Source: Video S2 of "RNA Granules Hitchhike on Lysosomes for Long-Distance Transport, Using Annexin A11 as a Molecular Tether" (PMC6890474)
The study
The authors ask how RNA, packed with proteins into granules that have no membrane, is carried over long distances inside mammalian cells. They use live imaging, proximity-labelling proteomics and test-tube assays, in cell lines, neurons and zebrafish.

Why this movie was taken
It is part of the first, descriptive section, and films an mRNA reporter together with an organelle marker in a living U2OS cell (human osteosarcoma line). Cyan, labelled actin-MS2: actin mRNA carrying MS2 binding sites, seen through a fluorescent MS2 coat protein (MCP). The MCP probe described carries a nuclear localisation signal, so probe also collects in the nucleus. Red: LAMP1, which marks lysosomes; the authors call all LAMP1-positive structures lysosomes. One merged panel. The arrowhead was added by the authors. 300 frames; the printed clock runs from 00:00:00 to 00:49:50, which read as h:min:s means 10 s per frame, but the units are not printed. Whether this cell was heat-shocked is not stated, and no scale is given.

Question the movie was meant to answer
How do the actin mRNA signal and the LAMP1-labelled structures move over time, and is there any spatial relation between them?

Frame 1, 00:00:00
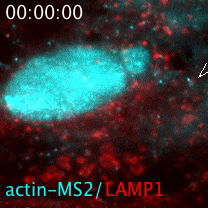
This U2OS cell carries actin mRNA out of its nucleus as ribonucleoprotein particles, which elsewhere are known to diffuse, anchor to cytoskeleton or move in motor-driven runs. Lysosomes are regular long-distance travellers: kinesins pull them outward along microtubules and dynein pulls them back toward the nucleus. The experiment asks whether RNA particles, which have no membrane of their own, move independently of these organelles or together with them.

At the start, MCP fills the nucleus, as its localisation signal predicts, so that signal is mostly unbound probe and says little about nuclear mRNA. A small rounded body beside the nucleus also holds probe, probably a micronucleus or a nuclear lobe, both common in this line. In the cytoplasm, sparse MCP puncta stand out as candidate actin mRNPs; their brightness alone cannot tell single transcripts from granules. LAMP1 marks a far more abundant population, from small puncta around the nucleus to larger clustered bodies, some with a rim brighter than the centre, as expected for a protein of the limiting membrane.

Most mRNA puncta lie apart from clear LAMP1 signal. The one at the arrowhead has faint LAMP1 signal close by, but in a crowded cytoplasm one frame cannot separate attachment from chance proximity; shared movement would be stronger evidence.

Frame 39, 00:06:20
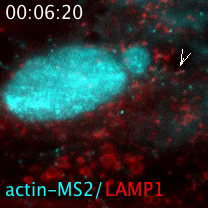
The marked actin mRNP touches a small lysosome for about two minutes and is then left behind, so this first contact ends in separation rather than transport. The mRNA and LAMP1 signals lie side by side until about 01:30 and overlap from 01:40 to 02:10. From 02:20 the lysosome shifts toward the nucleus, while the bright mRNA punctum stays near its old place, still beside the lysosome at first and clearly apart by 03:20. It can be followed there until about 04:30, when it dims, so it probably came off the lysosome rather than bleaching on it.

By about 04:00 the lysosome has come up against a neighbouring lysosome, and the joined pair then nearly stalls. A short dynein-driven pull or tethered drift could explain the shift. A much weaker MCP spot remains on the joined lysosomes, so a smaller mRNP may be docked there. The arrowhead follows these lysosomes, not the bright particle.

Elsewhere, the large lysosomes below the nucleus hardly move, and one bright mRNA punctum near the lower nuclear edge holds its place from 03:10 to 06:20 without clear LAMP1 overlap, probably anchored. Lysosome contact is thus not the only state of these particles.

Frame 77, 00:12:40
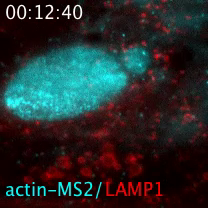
The joined lysosomes at the arrowhead part again, which fits a temporary contact between them rather than fusion. The marked body stretches from about 06:50 and by 07:50 resolves into two LAMP1 spots. The smaller one moves a short way toward the nucleus and nears another lysosome by 08:20, while the larger stays almost still with weak MCP signal on it; the arrowhead ends after 08:30. The small lysosome could have been pulled briefly by a motor, but no actin mRNP is carried any distance.

Other actin mRNPs behave independently of clear LAMP1 signal. The particle near the lower nuclear edge weakens and shifts slightly around 08:10, recovers, and stays distinct until about 12:20, fading by 12:40. More than nine minutes at one place supports anchoring, although one particle may have replaced another at 08:10.

In the small body beside the nucleus, one MCP focus has held its place since the start and a second is distinct by about 10:30. Both keep their positions in the body, as foci bound to chromatin inside it would; mRNPs held in cytoplasm above or below are an alternative.

The large lysosomes below the nucleus stay essentially in place, so much of the lysosome population offers little long-range transport in this interval.

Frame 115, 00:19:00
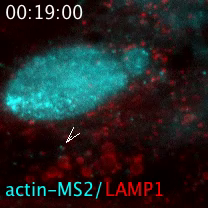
A second actin mRNP becomes a candidate for lysosome association: from 18:20 the authors mark an mRNA punctum in the cytoplasm between the nucleus and the large lysosomes below it. Beside it sits a small LAMP1 body that has kept this place since at least 14:00 and is about as bright as other small lysosomes here, and at 19:00 the mRNA touches it. Several mRNA puncta were already scattered around this lysosome at 12:40, and one also lies at the rim of the large lysosome next to it. I therefore cannot trace the origin of the marked punctum, and proximity alone does not establish docking.

The large lysosomes stay in place with only small local shifts, as before. Many smaller lysosomes around the small nuclear body likewise remain nearby, which fits tethering or short back-and-forth movement.

Inside the nuclear outline, MCP keeps a granular concentration toward one end while its individual bright spots rearrange. These could be mobile nuclear mRNPs or uneven free probe. A few LAMP1 spots also lie within the nuclear outline and hold their places, so cytoplasm above or below the nucleus is partly in focus and could contribute puncta. This does not show export.

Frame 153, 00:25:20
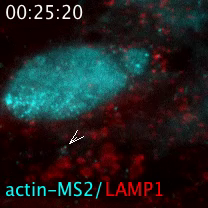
The second pairing is long-lived but almost stationary: the marked actin mRNP stays with the small lysosome between the nucleus and the large lysosomes, shifting slightly by 20:00 and then holding nearly the same site through 25:20. Free diffusion would have carried it away: in fibroblasts cytoplasmic beta-actin mRNA has diffusion coefficients of about 0.1 to 0.4 µm²/s (PMC4764586), enough to spread more than 10 µm in six minutes if unconfined. Tethering to the organelle, to cytoskeleton or within a crowded local structure is likelier. The mRNA signal looks strongest around 22:10, when two puncta nearly merge, and by 25:20 several faint puncta sit around the dim LAMP1 body. They could be mRNPs docked on this one small lysosome, but neither partner moves enough to test shared movement.

The neighbouring large lysosomes also stay in place, so local confinement alone could keep mRNA and organelle close. Near the small nuclear body, an mRNA punctum seen beside lysosomes at 19:00 is no longer distinct at 25:20, so not every such proximity remains visible.

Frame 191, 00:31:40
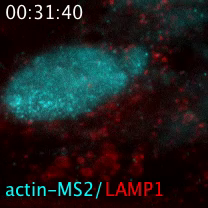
The second pairing stays tethered rather than travelling: actin mRNA keeps almost the same site through 28:30, its MCP signal clearer at 27:30 and weak again a minute later. The arrowhead ends after 29:00, yet the dim body remains at 31:40 with faint MCP beside it. Its LAMP1 signal matches that of other small lysosomes here, so it is probably a small lysosome with mRNA on or around it. More than twelve minutes at one place strengthens the case for anchoring.

The large lysosomes also keep their positions, so they give no test of co-transport, but one gathers mRNA at its rim. An mRNA punctum that had wavered in the gap beside it lies just below its lower edge from about 29:50 and stays there to 31:40; a jump between about 29:20 and 29:50 makes its identity likely rather than certain. A separate punctum appears at the upper edge of the same group by 31:40. These could be docking or crowding against a fixed surface.

Inside the nuclear outline, the granular MCP stays concentrated at the same end while its bright spots keep rearranging, and the compact spot at the tip is more diffuse by 31:40. That fits local mobility within a persistent region, without visible export.

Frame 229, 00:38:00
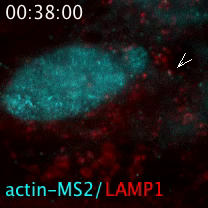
A small lysosome leaves the edge of the cluster beside the small nuclear body, and actin mRNA becomes visible on it as it goes, giving a third candidate for shared transport. The lysosome holds its place at the cluster until about 36:20, when the authors mark it, and then creeps steadily away. By 38:00 it has moved about one-twentieth of the nuclear length. MCP signal on it is weak at 36:30 and rises sharply at about 37:50, and by 38:00 MCP and LAMP1 overlap in one compact punctum. An mRNP may have docked while the lysosome was already moving, or a faint one may have come into focus. The cluster behind it stays put.

The large lysosomes below the nucleus again keep their places. The mRNA punctum that lay just below the lower edge of one of them moves onto its rim by about 35:30 and is still there at 38:00, while the one at the upper edge fades. This lysosome thus keeps mRNA at its surface without travelling.

Inside the granular end of the nucleus, one bright MCP focus holds nearly the same place from about 32:40 to 36:40, dimming briefly around 35:10. Such stability differs from the rearranging spots around it: it could be a transcription site or a slow mRNP.

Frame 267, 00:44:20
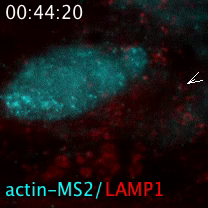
The third pairing gives the best evidence so far for shared movement: the actin mRNP and its small lysosome continue together, away from the cluster beside the small nuclear body. MCP and LAMP1 overlap at 38:00 and lie side by side from about 39:00, with the mRNA mostly on the side facing the nucleus. The mRNA signal drops around 40:00 to 41:00, yet a weak spot keeps its place against the lysosome at 41:10 and up to 44:20. The pair covers about one-eighth of the nuclear length by 41:10 and then nearly stalls beside other lysosomes. The cluster it left stays in place, so whole-cell drift cannot explain it.

The steady side-by-side arrangement suggests an mRNP docked on the lysosome's surface, moving as passenger. The pair advances by small, fairly even steps instead of jumps. If the nucleus is of ordinary length, about 20 µm, the pace is roughly 0.01 µm/s, against a median of about 0.6 to 0.7 µm/s for motor-driven lysosome runs elsewhere (PMC3908945). Slow pulling against tethers, or drift of tethered material, fits better than free motor runs.

The large lysosomes remain stationary. An mRNA punctum stays at the lower rim of one until about 41:40 and is then indistinct, so mRNA contact is not limited to moving lysosomes.

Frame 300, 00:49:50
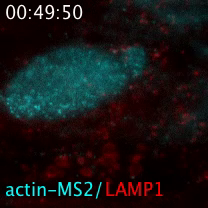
The third actin mRNP and its lysosome make no further run but probably stay attached. The site holds nearly still through 47:00, the arrowhead ends after 47:10, and a weak MCP spot keeps the same side of the LAMP1 signal to the end when the last two and a half minutes are taken together. In single views near 49:50 it is hardly above background, so replacement by another particle is possible. The pairing therefore looks like one shared displacement followed by tethering or pausing. Another small lysosome nearby moves off from about 48:00 without clear mRNA on it.

Small lysosomes near the small nuclear body rearrange and the cluster there looks looser by the end, while the large lysosomes below the nucleus stay put. An mRNA punctum shows again at the lower rim of one of them from about 46:40; it may be the earlier particle back in view or a new one.

In the granular end of the nucleus, a coarse MCP clump near the tip breaks up by about 46:30 and smaller clumps form elsewhere in the region by 48:50. The granularity is rearranged rather than lost, and export is not visible.

Overall, the movie supports lysosome association and limited shared movement, but does not demonstrate long-range co-transport.

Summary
In this U2OS cell, actin mRNPs and lysosomes share a crowded cytoplasm, and a few mRNPs stay with a lysosome for minutes. Most mRNA puncta lie apart from clear LAMP1 signal. The first marked mRNP touched and overlapped a small lysosome until 02:10; the lysosome then moved toward the nucleus and the bright mRNP was left behind, only a weak MCP spot remaining on the lysosome. The second stayed from 18:20 to at least 29:00 at a small, almost immobile body with LAMP1 signal like that of other small lysosomes. In the third, a small lysosome left the cluster beside the small nuclear body from about 36:20, mRNA became clear on it at about 37:50, and the two moved together until about 41:10, then nearly stalled, probably still attached. Unmarked mRNA also stayed at the rim of a fixed large lysosome, from about 35:30 to 41:40. Large lysosomes kept their places for 50 minutes. Elsewhere ANXA11 tethers RNP granules to lysosomal membranes (PMC11928461); here neither tether nor motor is visible. Both signals dimmed by more than half, probably through bleaching, so a lost punctum need not mean detachment.

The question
Partly. The movie shows contacts lasting minutes, and one shared displacement while the cluster left behind stayed put, which argues against whole-cell drift. Its length is about one-sixth of the nucleus over five minutes for the lysosome, and about one-eighth with mRNA clearly on it. The movement was gradual, without fast runs at 10 s sampling. Long-range co-transport is not shown: the second pairing hardly moved, the third stalled, and the first separated. Three chosen examples give no frequency. Across the cell, about 15% of clear MCP puncta lay next to a LAMP1 punctum, against about 10% at nearby shifted positions, and the brightest showed no excess. Contact alone is therefore close to chance; shared movement is the better evidence.

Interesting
1. MCP stays granular at one end of the nucleus, its spots mostly rearranging, though one focus held its place for about four minutes (32:40 to 36:40). It could be a region rich in actin mRNPs; uneven probe or overlying cytoplasmic particles are alternatives, since lysosomes also show within the nuclear outline. The pattern is clear, its identity uncertain. Test with z-stacks, MCP in cells lacking MS2 mRNA, and single-molecule FISH.

2. The small body beside the nucleus retains MCP for 50 minutes. Since the probe carries a localisation signal, its envelope is probably intact and import-competent, whether micronucleus or lobe. Two MCP foci keep fixed places in it, one for nearly the whole movie and one from about 10:00 to at least 40:00. They might be transcription sites of the reporter inside it. I am confident about their persistence, not their identity. Test with DNA and lamin staining, intron FISH, z-stacks and photobleaching.

3. Large lysosomes stay fixed while small ones rearrange, yet mRNA contacts both. Size may not be the cause: elsewhere, swelling lysosomes slowed their diffusion but not their motor-driven runs (PMC3908945), and perinuclear lysosomes are less mobile than peripheral ones (PMC12864862). Fixed lysosomes may hold mRNA in place while a mobile few carry it; this is a guess. Test by tracking at sub-second intervals, scoring mRNA contacts by lysosome size and position, and depolymerising microtubules.

